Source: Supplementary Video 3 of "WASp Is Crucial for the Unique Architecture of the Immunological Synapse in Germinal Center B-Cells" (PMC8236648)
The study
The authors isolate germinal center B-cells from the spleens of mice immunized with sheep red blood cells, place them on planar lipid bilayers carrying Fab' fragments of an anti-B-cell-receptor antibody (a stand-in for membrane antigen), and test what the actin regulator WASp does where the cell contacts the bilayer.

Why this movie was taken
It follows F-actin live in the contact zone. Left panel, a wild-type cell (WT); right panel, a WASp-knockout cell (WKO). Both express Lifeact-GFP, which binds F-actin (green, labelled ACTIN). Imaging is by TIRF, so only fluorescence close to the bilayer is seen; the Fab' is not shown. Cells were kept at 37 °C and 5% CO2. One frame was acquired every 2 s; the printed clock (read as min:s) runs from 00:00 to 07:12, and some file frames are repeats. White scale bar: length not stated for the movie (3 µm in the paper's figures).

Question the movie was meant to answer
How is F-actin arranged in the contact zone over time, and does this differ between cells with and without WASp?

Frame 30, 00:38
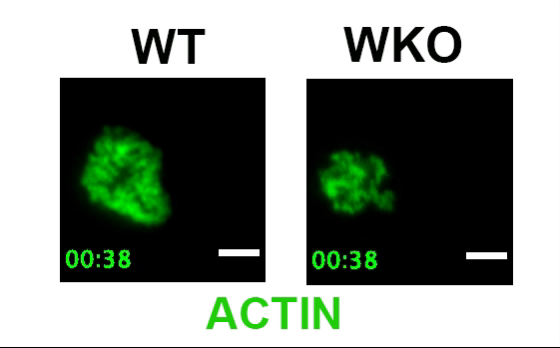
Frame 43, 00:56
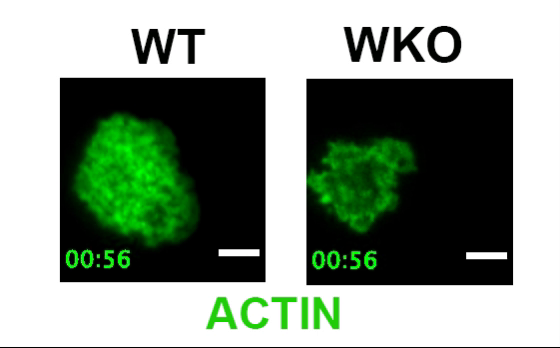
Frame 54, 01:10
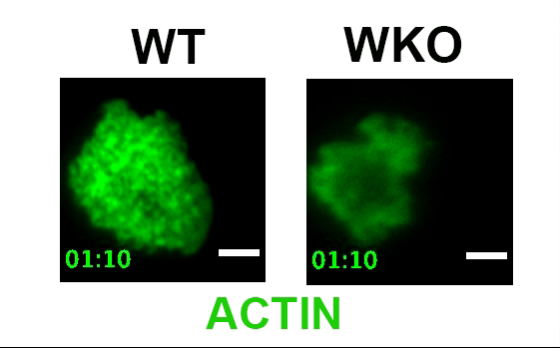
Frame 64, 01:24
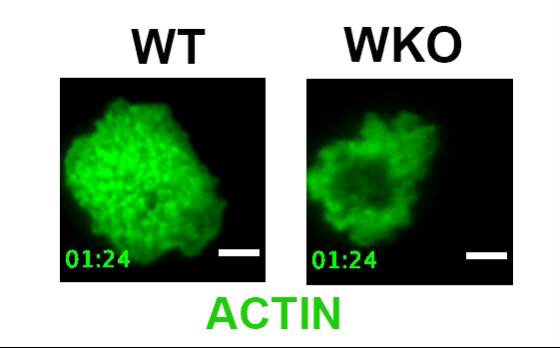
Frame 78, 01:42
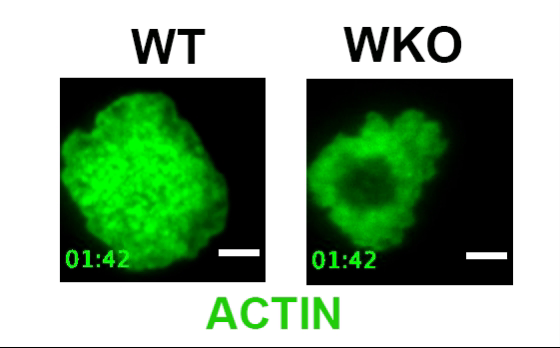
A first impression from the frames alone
The wild-type cell fills an early actin-poor centre, while the knockout clears a centre that first held foci. Frames: at 00:36–00:48 the wild-type meshwork has a thin, elongated centre that is filled by 00:56. The knockout has interior F-actin at 00:36–00:48, thins by 00:56 and shows a clean ring by 01:24–01:50. The two cells therefore pass through opposite sequences. Inference: WASp may act mainly in a backfilling step behind the advancing edge rather than in starting actin assembly. This would place its need in a window of about 00:45–01:25. Lifting of the knockout centre, suggested by reflection of the same pair in Supplementary Video 1, is a serious alternative.

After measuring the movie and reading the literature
Central actin gap refills in one normal cell
In one pair of cells, both lose actin at the contact centre early in spreading; the normal cell refills the gap within about 15 seconds, whereas the cell lacking WASp keeps an actin-poor centre for minutes, but one cell of each kind cannot show that WASp is the cause.

What cannot be tested comes first. There is one wild-type and one knockout cell, no membrane marker and no acute loss or rescue of WASp, so the cause of the difference is not tested, and nothing here can be extended beyond this pair.

The first reader called the two cells opposite. They are not. In 1 of 1 wild-type cell the centre was actin-rich at 22 s (1.45 times its surround), emptied to 0.48 at 42 s and refilled to 0.89 by 56 s; no other disc in that frame was below 0.74 (313 discs). In 1 of 1 knockout cell the centre bound late, reached 1.25 at 52 s, emptied to 0.64 at 72 s and 0.50 at 100-150 s, and peaked at 0.82 in later samples. The knockout's filled phase is less secure: a smaller disc already gives 0.89 at 52 s, and its random-disc control was uninformative. The difference that remains is refilling.

Could membrane lifting explain the dim centre? Supplementary Video 1 shows the same cells by reflection. In wild type almost all actin loss occurred with the patch still dark; a bright spot appeared only at 42-50 s and went as actin returned. In the knockout, actin fell from 1.26 to 0.65 while the patch was darkening, and brightening followed from 58 s. Against a simple order, knockout actin rose to 0.76 at 60 s and then fell to 0.44 as the patch brightened, so lifting may account for part of the later depth. Reflection-dark pixels of that centre carried 0.61-0.72 of peripheral Lifeact at 68-150 s, but 0.84-0.90 at 200 s. Onset shifts by seconds with registration, and reflection darkness is not height. A focus or illumination change at 01:00-01:12 also smooths the knockout panel.

The interpretation is partly supported: refilling is a separate, visible event that this knockout cell lacks. 'Rather than starting assembly' is not supported, since the paper plots a slower initial Lifeact rise without WASp (Fig. 4E). A fixed 00:45-01:25 window is not supported by one cell of each kind that bound at different times.

The paper already shows the knockout half: rings (Fig. 4C), a filled tip followed by a dark lane (Fig. 5H 'Absent'), bright centres by reflection (Figs 2C, 6F), and the conclusion that WASp makes and stabilises central foci. I found neither the wild-type clearing and refilling nor its order relative to lifting. The 'Stable' kymograph shows no obvious early gap, so this may be a feature of one cell. The nearest other work describes actin-poor centres in contracting B cells.

What is left is a small, real kinetic detail in a single wild-type cell. Scoring the authors' live cells with paired reflection images would settle whether it is general.

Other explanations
1. Membrane lifting alone dims the centre (about 20% as the initiator). For: knockout centre is IRM-bright from about 60 s, and its second phase of actin loss (60-76 s) runs with brightening. Against: first actin loss precedes brightening in both cells; deficit also in IRM-dark pixels at 68-150 s.

2. Cell-to-cell variation unrelated to WASp (about 35% for the difference in refilling). For: n=1 each; the published 'Stable' kymograph, the likely wild-type type, shows no obvious early gap, so the wild-type hole may be unusual; about 14% of knockout cells are stable and the rest of wild type are unstable. Against: population data on central foci go in the same direction (Fig. 5D-I).

3. Global delay: the knockout runs the same programme later (about 15%). For: later binding and clearing, partial recovery to 0.82 by 310 s. Against: the gap lasts over 3 min against about 20 s.

4. Focus or display makes the ring (under 10%). Against: decline starts before the blur, ring persists as sharpness recovers.

5. WASp needed for starting assembly as well as, or instead of, backfilling. Not excluded: the paper plots lower initial Lifeact rate (Fig. 4E).

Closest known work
Nearest, opened: PMC8236648 (source). Same: central foci need WASp, knockout centre poor in F-actin. New beyond it: only the wild-type fill-clear-refill course and its order relative to IRM, in one cell.

PMC10715734 (opened, passages): splenic B cells in contraction have inner actin foci around an F-actin-poor centre, dependent on N-WASP, not WASP. Differs: about 4 min, contraction, no refilling described in passages read.

PMC3818172 (opened, passages): WASP loss lowered F-actin without clearly changing its distribution in splenic B cells; differs from the persistent hole here.

PMC4355629 (opened, passages): WASP makes actin foci in T-cell synapses with an actin-depleted centre; different cell.

PMC6917489 (opened, passages): Arp2/3 foci after B-cell spreading; no early hole in passages read.

PMC7890359 (abstract only): central F-actin decrease at T/B synapses, described as reversible.

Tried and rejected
First segmentation used wrong panel bounds and picked up the printed clock in early frames; redone.
Whole-contact Lifeact/IRM correlation: sign-changing and edge-dominated; it neither supports nor excludes lifting.
Knockout random-disc control: discs could overlap the hole and did not separate it.
Fab' movie as a test of antigen at the hole: unusable.
Independent cells from kymographs: 'Stable' shows no obvious early gap; low resolution, one line. 'Absent' and 'Unstable' genotypes are not stated in the legend seen.
Literature searches found no matching report; open-licence titles and abstracts only.

